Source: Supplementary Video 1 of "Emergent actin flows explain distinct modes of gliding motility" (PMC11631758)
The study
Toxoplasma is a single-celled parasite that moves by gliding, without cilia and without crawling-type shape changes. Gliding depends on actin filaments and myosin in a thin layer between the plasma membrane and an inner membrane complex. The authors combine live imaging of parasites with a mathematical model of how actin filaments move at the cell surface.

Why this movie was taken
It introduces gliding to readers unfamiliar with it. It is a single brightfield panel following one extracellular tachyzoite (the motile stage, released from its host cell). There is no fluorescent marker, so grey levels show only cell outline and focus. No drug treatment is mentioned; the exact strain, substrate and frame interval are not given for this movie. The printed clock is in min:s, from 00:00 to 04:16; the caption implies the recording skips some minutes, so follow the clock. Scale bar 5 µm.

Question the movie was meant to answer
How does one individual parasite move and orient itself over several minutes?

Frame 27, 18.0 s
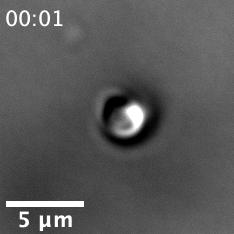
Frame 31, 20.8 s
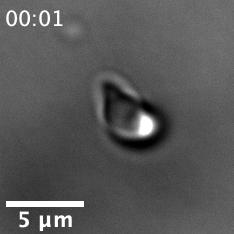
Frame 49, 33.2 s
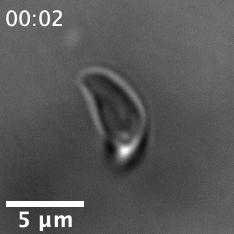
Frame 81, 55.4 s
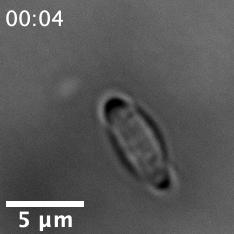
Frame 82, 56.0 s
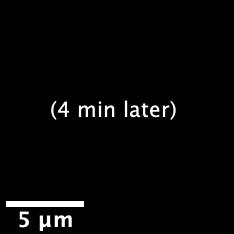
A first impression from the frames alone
The cell appears to rest as an arch on its two ends with the concave side facing the substrate, a posture not obvious in the later productive cycles. Seen: at frames 75 and 81 outline contrast inverts twice along the body. Both tips are dark with a pale halo, like the twirling foot and the flat crescent, while the middle is pale with dark edges, like raised fronts elsewhere. If that contrast sign reports height consistently, the middle lies farther from the surface than both ends. The post-gap straight profiles at frames 159, 201 and 254 lack this double inversion. Inference: this is the concave-side-down phase expected if the cell rolls through a full turn in one sense rather than rocking back. Contact limited to two poles could also explain the poor thrust before the gap. A different focus setting after the gap is the main rival.

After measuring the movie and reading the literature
Gliding parasite briefly seems propped on both ends
In one event just before the cut in the movie, a curved parasite looks straight and its contrast suggests that both ends sit lower than its middle while it pivots on its rear end and sets its front end down; a weak version of this contrast is seen in one of its three later forward-moving cycles.

Two tests this claim needs could not be run: a focus calibration linking contrast to height, and an image of surface contact. What follows rests on one landing in one cell.

A Toxoplasma tachyzoite is a stiff crescent, so a straight outline implies that its bend points toward or away from the glass. Just before the cut, the midline bow falls from 0.8 um to near zero. At frame 81 both ends carry the pale halo of a cell lying flat (about +20 to +30 grey levels), while the middle has the dark rim of a raised body (-46/-33); noise is about 4. The double inversion is real, in 1 of 1 pre-gap landings.

It is neither as long nor as still as first described. The front reads as raised at 64-65 and is flat-like on both sides only in 76-81. The rear spot stays nearly fixed while the front spot moves about 1.4 um and darkens. The cell is pivoting on its rear and setting its front down.

Low ends and a high middle are the likeliest reading. The posterior-down twirling foot is dark with a halo and the free body bright, and the same middle is not inverted in flat frames 1-4, with stable background. Against this, the core never becomes brighter than background, and lensing that depends on roll is not excluded.

The comparison with productive cycles counts partly against the finding. In 3 of 3 helical landings the cell passes through a straight posture between left and right bows. In 1 of 3 (248-251) both ends are flat-like around a weakly inverted middle; in 1 of 3 (195-196) the middle only dips; in 1 of 3 (157-159) there is no inversion. Halos of flat cells are broader after the gap, so focus differs and the weaker signals cannot show a different posture. Nor can they show the same one.

A full roll in one sense fits the helical cycles but is cut off before the gap. Two-ended contact as a cause of poor thrust is untested, and the sliding front speaks against it.

Fig S1A shows this cell in this posture at 3.25 s, labelled only 'forward'. Reflection imaging of helical gliders already reported a new apical contact as the old one reaches the rear (PMC6372287). What is left is small: in one patch-gliding event the roll took about 12 frames, against 3-5 in three helical landings. The three other movies opened cannot test it.

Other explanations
1. Focus differs after the gap, so the contrast with later cycles is partly optical: likely contributor (about 75%). Flat-cell halo width 0.32-0.38 um before (frames 1-3) and 0.51-0.71 um after (130-136, 214-216); flat-cell mid fringe averages about +20 before and +50 after. Frames 40 and 45 gave 0.26 um, also narrow. This does not remove the inversion itself.
2. Focus drift inside the pre-gap clip: unlikely (5%). Background texture correlates 0.89-1.00 between four pre-gap blocks; partly fixed camera or dirt pattern, so weak support.
3. Taper or lensing without an arch: a thick middle has a higher centre than thin ends (about 20%). Against: the same middle is not inverted when the cell lies on its side in frames 1-4, and the wide rear cap is dark. For: the cross-section may not be round, so contrast could depend on roll; core never exceeds background.
4. Convex side down with both ends raised (about 8%), the back-contact posture of Fig S7. It needs the opposite contrast sign, against the twirling foot.
5. Splice or duplicate artefact: excluded for these frames; duplicates only at the title card, 82-121.

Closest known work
Nearest: PMC6372287 (Tosetti 2019, opened by search terms). Reflection imaging of helical gliding tachyzoites: when the adhesion site reaches the basal pole, a second apical site forms. Same: contact at both poles at the start of a cycle. Differs: helical gliding, direct contact readout, no body height or roll described in the passages read. Left as new: the same kind of step suggested in one patch-gliding event, apparently slower.
PMC9839348 (opened): reviews those studies and Hakansson 1999 (left side, roll to right side, flip back); also apical and posterior adhesion in sporozoites (Munter 2009). No arch in passages read.
PMC11631758 (source, opened): same cell and patch gliding; posture pictured, not discussed.
PMC5242020 (opened): cites front and rear adhesion sites in sporozoites.
Hakansson 1999, Munter 2009 and Pavlou 2020 were not opened.

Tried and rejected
First segmentation and crops missed parts of the cell; replaced by straightened profiles. Fits that failed in a check (length about 5 um at 156, 194, 290) were not used. First focus-stability test was contaminated by the cell and gave low correlations (-0.02 to 0.49 between pre-gap blocks); repeated in cell-free areas. Radial profiles of the straight cells picked internal edges and were not used. Other movies gave no height information. My earlier statement that both ends are positive at 247 was wrong: the front is still negative there (-19/-31) and turns positive at 248.

